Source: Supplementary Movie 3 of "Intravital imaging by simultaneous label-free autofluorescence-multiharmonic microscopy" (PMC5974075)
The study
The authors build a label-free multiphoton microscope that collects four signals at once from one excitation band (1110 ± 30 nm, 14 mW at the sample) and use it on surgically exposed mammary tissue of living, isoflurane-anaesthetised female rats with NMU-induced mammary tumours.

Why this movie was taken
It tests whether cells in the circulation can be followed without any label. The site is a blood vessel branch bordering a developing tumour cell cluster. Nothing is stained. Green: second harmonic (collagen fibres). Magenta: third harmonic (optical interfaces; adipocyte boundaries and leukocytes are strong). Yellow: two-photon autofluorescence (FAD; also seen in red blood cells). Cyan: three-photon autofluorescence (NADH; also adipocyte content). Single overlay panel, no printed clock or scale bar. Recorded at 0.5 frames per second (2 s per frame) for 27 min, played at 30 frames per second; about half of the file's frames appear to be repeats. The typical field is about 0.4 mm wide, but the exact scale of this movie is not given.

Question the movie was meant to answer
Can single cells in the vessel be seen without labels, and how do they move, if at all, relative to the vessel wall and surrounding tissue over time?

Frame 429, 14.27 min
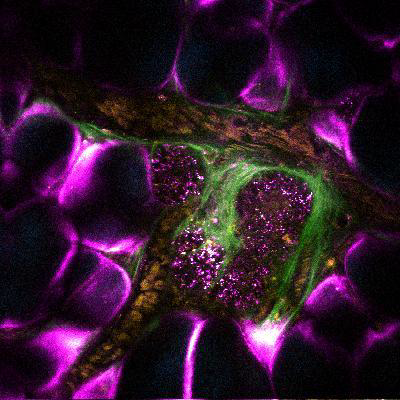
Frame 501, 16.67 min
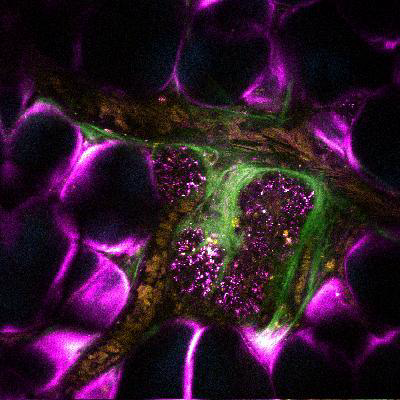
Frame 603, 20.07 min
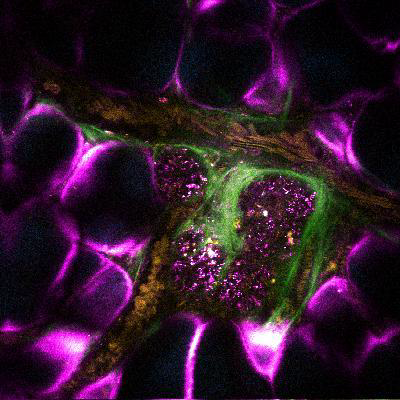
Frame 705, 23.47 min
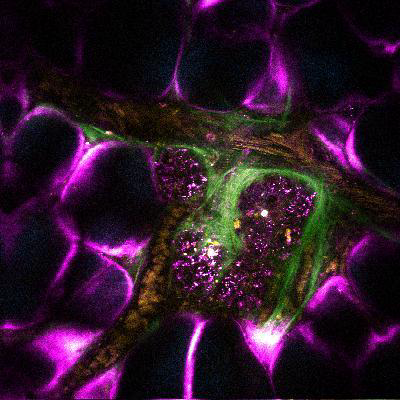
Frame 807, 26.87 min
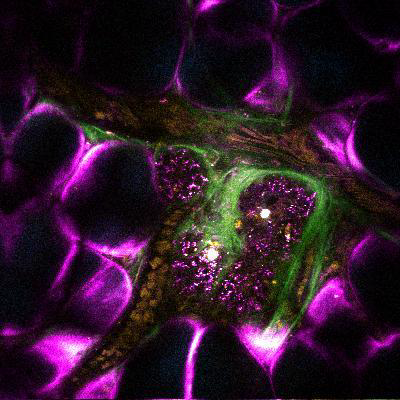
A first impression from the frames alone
A fixed focus appears in a tumour lobe and grows for about 12 min, bright in several channels. Seen: nothing distinct at about 13.3 min. A spot is clear by about 15 min, about 4 µm at 15.7 min, 5-6 µm at 20 min, nearly 8 µm at 23.5 min and about 10 µm at 27 min (assuming a 0.4 mm field). It saturates to white, so several signals rise together, and it holds its place through repeated plane shifts. Known: repeated multiphoton scanning can create growing luminescent spots in lipid-rich material (PMC4208781). Inference: accumulating photodamage is likeliest. However, the focus arises where third-harmonic puncta are sparse, which lipid-seeded damage alone does not predict. A dying or rupturing cell, or a pigment- or haem-containing granule acting as absorber, could also seed it. Either way it may set a limit on how long the method stays harmless.

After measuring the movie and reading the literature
Two bright spots swell during long tumour imaging
In one 27-minute label-free laser recording of a living rat's tumour, a tiny fixed spot appeared after about 14 minutes and swelled to about 8 micrometres while a second, already bright spot about 50 micrometres away also swelled, a pattern that resembles known slow laser damage, although the cause was not tested.

The cause of what follows is untested: the recording has no laser-off period, power series, unexposed field, depth stack or stain. What is seen is this.

A rat mammary tumour border was scanned every 2 s for 27 min to follow blood cells. Inside a tumour lobe, at a place near background until about 13.6 min, a point of light appears, crosses threshold at 14.1 min and grows to the end. Using the scale bar of Fig. 3b it ends near 7.7 µm. It stays fixed to the tissue, does not follow short plane shifts, and brightens while the field dims. It is whiter than equally bright third-harmonic puncta or fat-cell walls, so another signal has joined the third harmonic; which one cannot be read from a clipped overlay.

A second patch, about 53 µm away, was bright from the first frame, enlarged in the first 5 min, held steady, then swelled to about 11 µm. These two are the strongest whiteness gains in the field and both steepen after 20 min. A dark void also opens about 12 µm from the first focus. The first reader's argument that the site lacks third-harmonic puncta fails by two detectors, so it cannot count against lipid-seeded damage.

Cumulative photodamage is the likeliest cause, about 65%. Two sites in different lobes speeding up together fit a shared dose, and similar growing spots are known under repeated multiphoton scanning, in vivo included. The same laboratory later reported growing signal and then bubbles in excised meat.

Several results count against it. None of 2 other time-lapses gives a clean repeat, including 70 min at another site; there 14 of 68 late white blobs are new, but they look like cells and level off. The second focus was not dose-delayed. A control yellow cell brightened too, and the lobe changed unevenly, so slow entry of bright objects into the plane remains possible, about 18%. Pulse energy was below a level that caused no change in meat over a shorter exposure.

No passage read in the source mentions the foci. Figure 3 uses this field before the new focus forms, and the statement that no laser damage was noted concerns the 70 min movie. This is one example of a known kind of event, useful as a caution for this recording, not yet a limit for the method. A decisive test would pause the laser midway, vary the power, take a depth stack and stain the site.

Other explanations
1. Bright objects moving slowly into the plane (about 18%). For: the field shows slow structural change, the lobe brightens and darkens unevenly, one yellow control rises, a void opens nearby. Against: surrounding puncta stay while the spot grows from one or two pixels, and area does not follow plane jitter. No depth stack exists to exclude it.
2. A dying, rupturing or newly autofluorescent cell without laser cause (about 12%). For: final size is cell-like, and the void. Against: starts subcellular, does not level off, and the second patch steepens in the same minutes. No death stain exists.
3. Arriving leukocyte (about 3%). Against: no cell is seen travelling in.
4. Display clipping alone (about 2%). Against: the rise is seen before saturation in all three display channels.
Pigment or haem as an absorbing seed is a sub-case of photodamage, untested; a faint line of puncta passes the site at frames 411-431.

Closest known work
Nearest: PMC10939229 (opened). Same: same laboratory, same four-signal method, new three-photon-channel signal rising with exposure, then bubbles. Differs: ex vivo chicken breast, 60 fs, 2.5 MHz, 9-20 mW.
PMC4208781 (opened). Same: repeated scanning gives fluorescent spots growing in number and size, in vivo included, with local lipid loss. Differs: 781/1005 nm picosecond lasers, mainly brain, about 52 mW in sections, deliberate damage.
PMC7880241 and PMC4128758 (opened by keyword): photodamage or phototoxicity discussed; no growing spot in the passages returned.
PMC5974075 (source, opened).
Left as new: one new and one enlarging focus in a published in vivo tumour recording at 14 mW, 10 MHz, and a void near one. No statement of these was found in print in 5 searches.

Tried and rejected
Gain rise: rejected, field dims. Focus jitter: rejected for short shifts; slow plane change not excluded. Third harmonic alone: rejected. Puncta-poor site: rejected by two detectors. Clean repeat in Movies 2 and 4: not found. First registration failed on a library argument, redone; whole-lobe registration smears early puncta, so onset and void were re-measured locally. Separating true enlargement from brightening of a fixed profile: not possible after clipping. Movie 1 as control: unsuitable, depth stack.

